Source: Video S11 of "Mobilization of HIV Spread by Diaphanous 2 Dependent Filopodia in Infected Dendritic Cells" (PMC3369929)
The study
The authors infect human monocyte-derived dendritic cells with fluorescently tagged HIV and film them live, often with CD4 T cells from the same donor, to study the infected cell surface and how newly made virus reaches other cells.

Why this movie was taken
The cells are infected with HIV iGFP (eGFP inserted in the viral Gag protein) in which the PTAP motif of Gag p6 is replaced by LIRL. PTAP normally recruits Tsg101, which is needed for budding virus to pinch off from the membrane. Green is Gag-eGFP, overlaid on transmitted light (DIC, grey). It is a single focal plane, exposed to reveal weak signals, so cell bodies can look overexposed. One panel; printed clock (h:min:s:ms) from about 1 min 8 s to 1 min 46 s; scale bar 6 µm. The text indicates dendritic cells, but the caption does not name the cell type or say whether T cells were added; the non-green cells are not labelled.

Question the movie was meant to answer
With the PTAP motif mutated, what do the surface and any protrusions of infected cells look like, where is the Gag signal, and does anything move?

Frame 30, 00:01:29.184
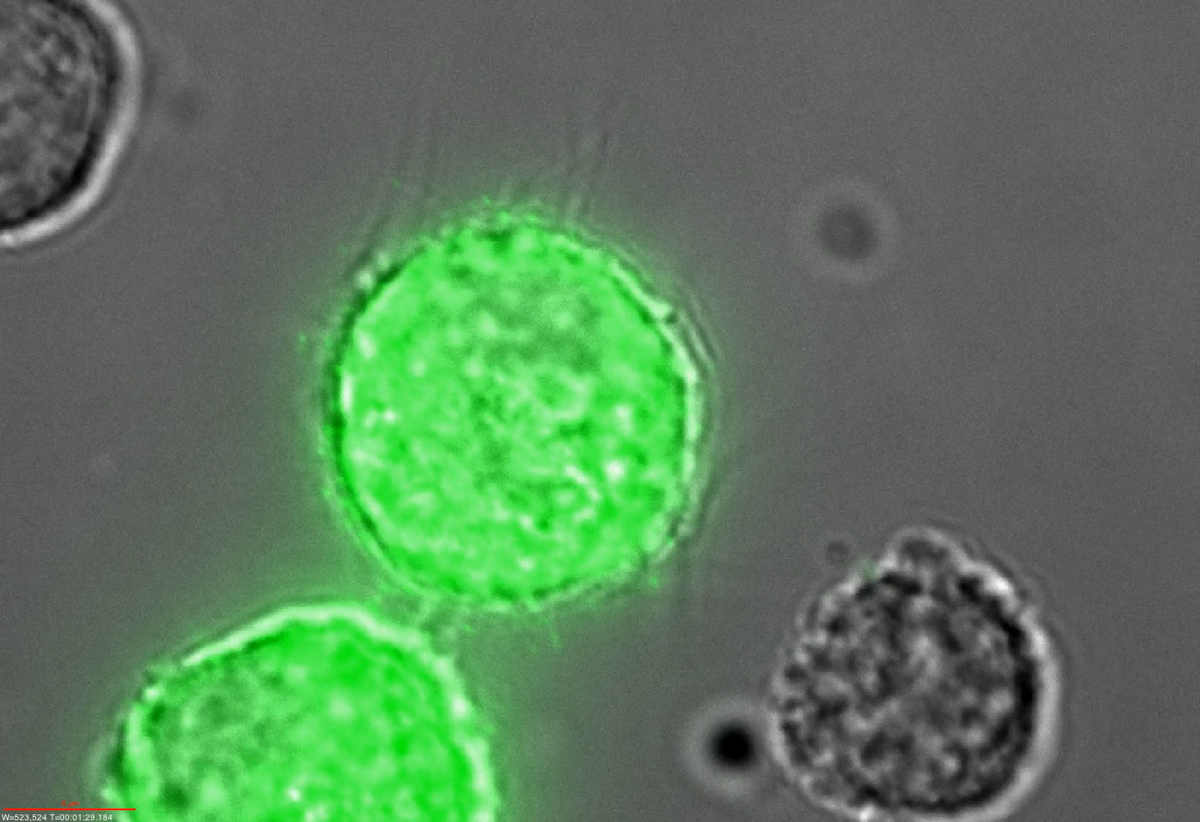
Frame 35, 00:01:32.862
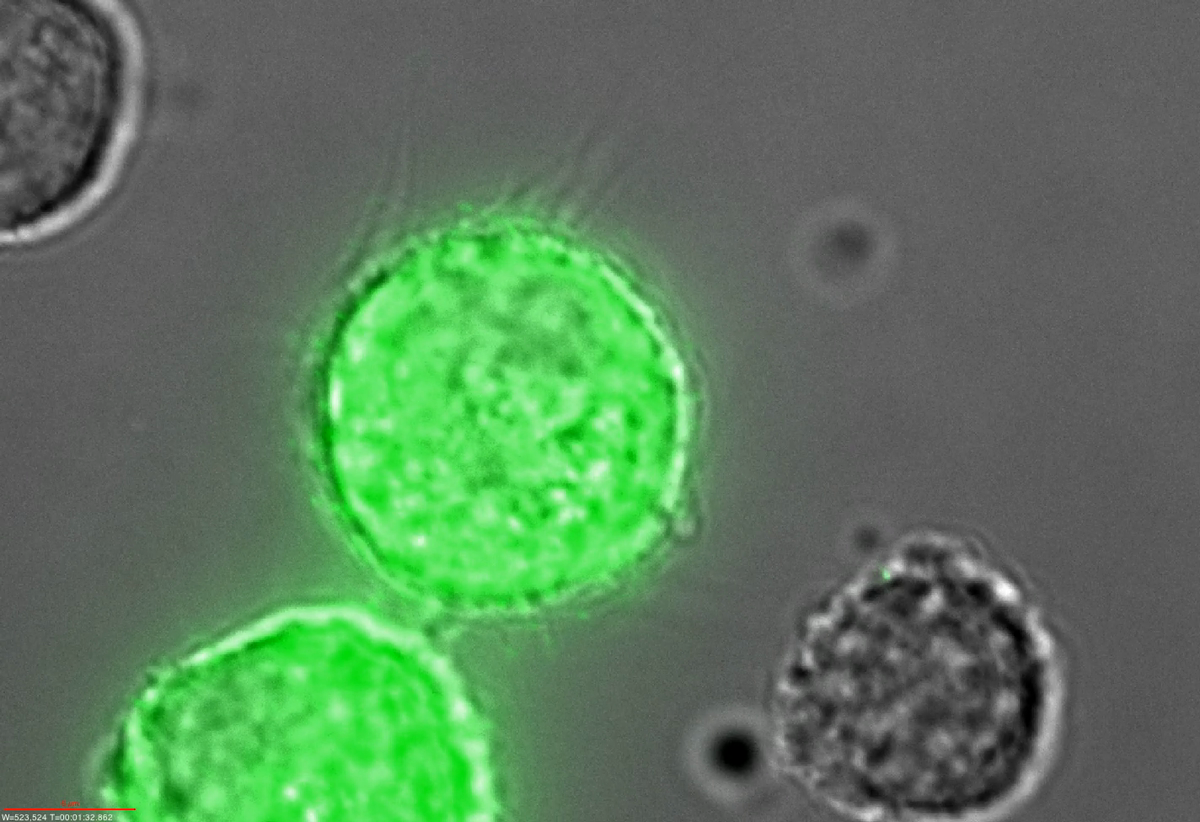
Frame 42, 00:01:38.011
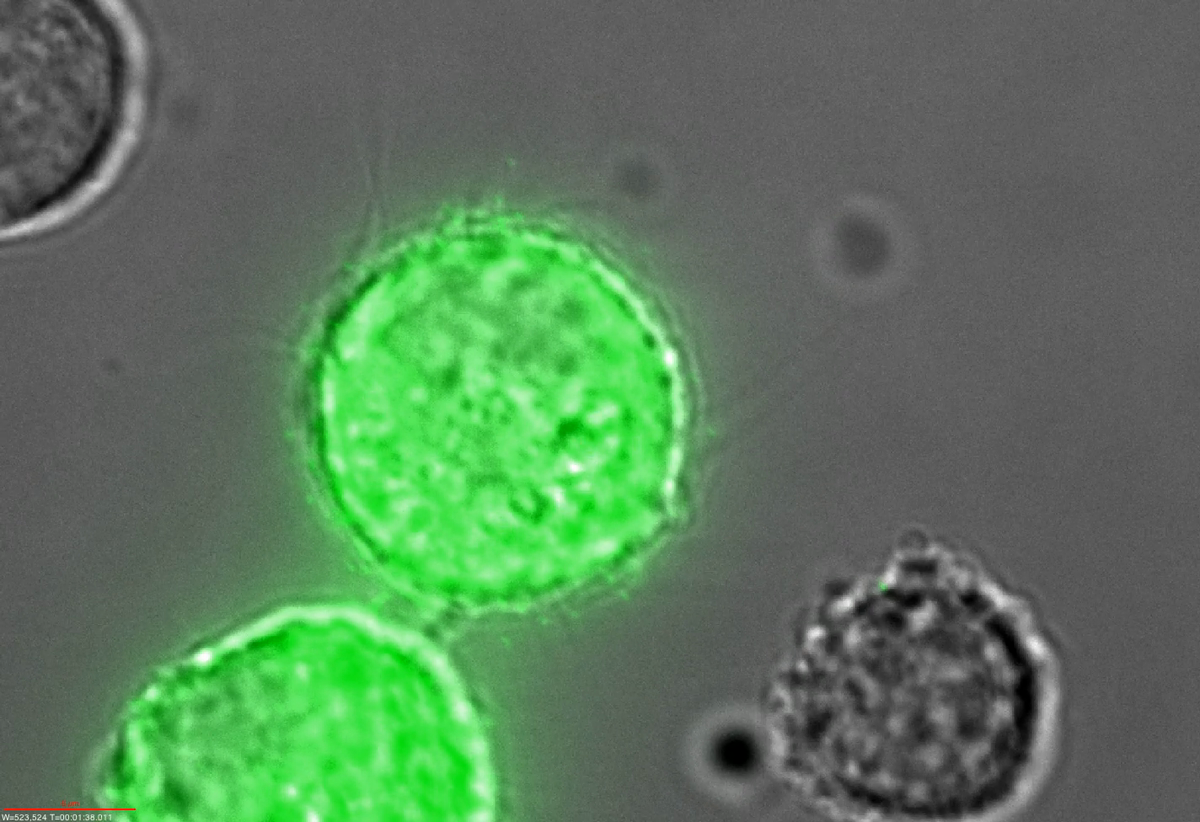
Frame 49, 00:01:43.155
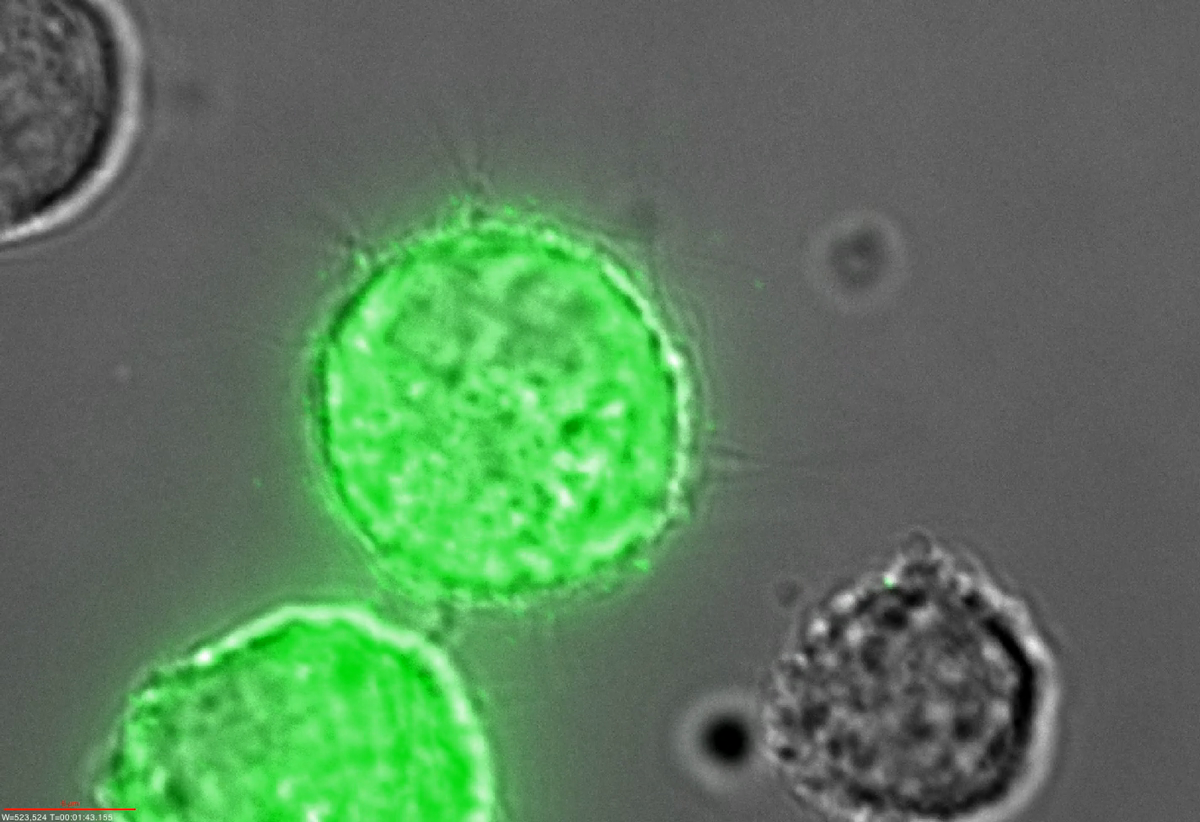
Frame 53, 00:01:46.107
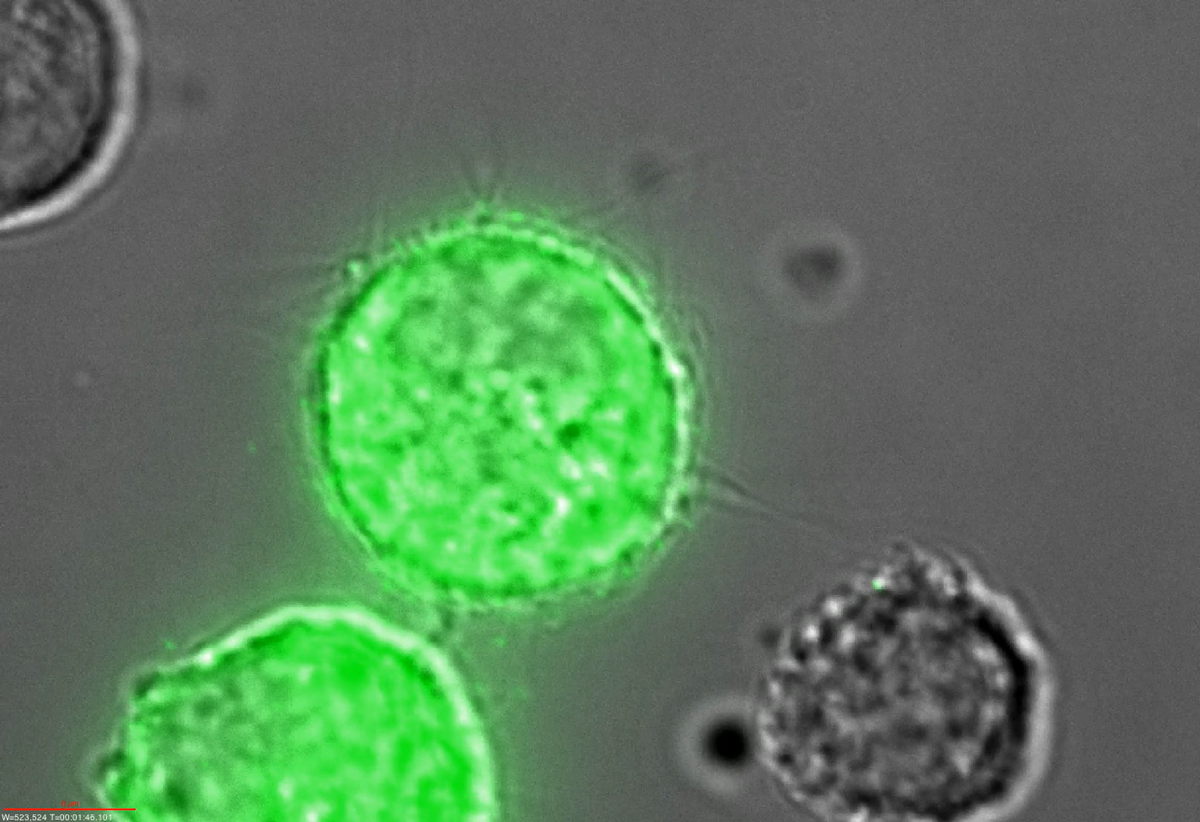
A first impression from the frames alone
A nearly straight process about 8 µm long sweeps some 60° in one direction, turning mainly at its base. Seen: over about 8 s the shaft goes from pointing obliquely away from the granular cell to pointing at its lobe, ending about 1 µm short without resolved contact. It stays almost straight, and its visible root seems to shift roughly a micrometre along the margin the same way. Inference: motion is concentrated in a basal hinge, or the root slides in the cortex, rather than the shaft bending. Such sweeping could let a tip search a large area without growing. Alternatives are flow, thermal rotation, or successive different processes entering focus.

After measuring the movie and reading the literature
Infected cell's long finger sweeps from its base
In one filmed event, a long thin finger on an HIV-infected cell swings about 40 to 60 degrees in eight seconds from its base, which is the sweeping motion the paper itself describes; what drives it was not tested.

The driver of this motion was not tested: there is no 3D view, actin marker, or fixed or inhibited cell. The one check of a pure basal hinge against a sliding root did not favour the hinge.

What is seen is one event on one cell. A thin process swings toward the granular neighbour in all 12 frames from 42 to 53. A line filter finds nothing convincing there in frame 38, and a polar kymograph shows one continuous track. Its upper fringe and bright core turn 62 and 63 degrees, the upper one without reversal in 11 steps, the core with two reversals. The lower fringe turns only 42 degrees with three reversals. The unequal fringes mean that defocus, or a second converging process, contributes. In 4 of 12 frames a faint Gag speck near the tip stays 7.6 to 7.9 µm from the root; afterwards it is lost.

The root shifts 1.5 to 2.4 µm along the margin, more than the first reader said. A hinge fixed on the visible outline is rejected, with residuals of 12.5 to 15.6 pixels. A pivot hidden 1 to 2 µm inside fits to 3.2 to 5.7 pixels, and a steadily sliding root to 2.9 to 4.3. The reader's two options therefore both stay open. The shaft is straight within about 10 degrees. A backward curve is visible in frames 48 to 50, but its measured size does not exceed the scatter in earlier frames.

The cell body turned about 3 degrees and the tracked floating particles do not follow the sweep. On the same cell, tracks converge from opposite sides in frames 18 to 25, which argues against uniform flow, though at another time. Thermal motion is less likely but has no control here.

One of five other movies gave a measured comparable sweep: an uninfected dendritic cell with T cells, 39 to 10 degrees. One example shows only that infection and the mutation are not required for a sweep of this kind. Seven sampled frames of Video S2 showed none.

The paper already reports the behaviour. Its abstract says filopodia routinely pivot at their base and trace arcs, and its Results call arcs directional. Figs 2A and 3A draw such arcs, and Fig 4E-F shows the mutant's filopodia, lengths and speeds. Figs S1 and S2 do not show this experiment. Leijnse and colleagues describe sweeping and rotation by actin twist in other cells. What remains is a few numbers for one event.

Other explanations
1. Basal root sliding in the cortex, alone or with a hinge: open, about 40% that sliding contributes. For: linear slide rms 2.9/4.3/3.6 px against 3.2/5.7/4.5 for the inside pivot. Against: cell texture turns only about 3 deg, so the whole cortex is not moving; a pivot out of plane on the curved surface also fits.
2. Successive or multiple processes entering focus, about 8%. For: two dark lines, converging late and turning different amounts (62 v 42 deg). Against: continuous track; constant speck radius in 43-46. A second process moving alongside the first is not excluded.
3. Passive thermal rotation, about 7%. Against: 11 of 11 steps in one direction on the upper fringe. But the core has 2 reversals, the lower fringe 3, and the event was picked for looking directional. The paper's Hurst exponent for arcs in general is 0.740. No passive control here.
4. Bulk flow or drift, about 4%. Against: large floating body jitters, upper blob goes down and up, resting ball stays within about 0.6 µm. In the kymograph, tracks on this cell converge from opposite sides in frames 18-25, so no uniform flow then; that is outside the 42-53 window.
5. Whole-cell rolling, about 1%: 3 deg of body rotation.

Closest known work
PMC3369929 (source, opened): same cells, same base-pivoting arcs, same search idea, PTAP velocities plotted. Left as new: only the angle, root-shift and fit numbers for this one event.
PMC8960877 (Leijnse 2022, opened): filopodia in other cells sweep or rotate about the base, attributed to actin-shaft twist with bending; myosin V/X depletion slows them; mean 0.4 deg/s for free tips; quotes 1.2 rad/s for macrophage filopodia (Zidovska & Sackmann 2011, not opened). This event averages about 5-8 deg/s, between the two. Differs: no HIV, 3D actin imaging, mechanism tested.
PMC3605414: abstract only; static filopodium mechanics.

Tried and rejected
My first-draft claim that a fixed pivot makes sliding unnecessary: withdrawn, because a linear slide fits as well or better. My claim that the base leads the tip by 5-11 deg in 48-50: reduced to unproven, because the same measurement gives -10 to +8 deg in 42-46. Speck tracking beyond frame 46: lost to noise or compression blocks. First tracer tracker locked onto cell edges, replaced; the small-sphere track jumped onto the granular cell and is unused. Unrestricted proximal/distal line fits jumped between fringes. The green spot on the granular cell is present from frame 38, before the sweep, so this sweep did not deliver it.

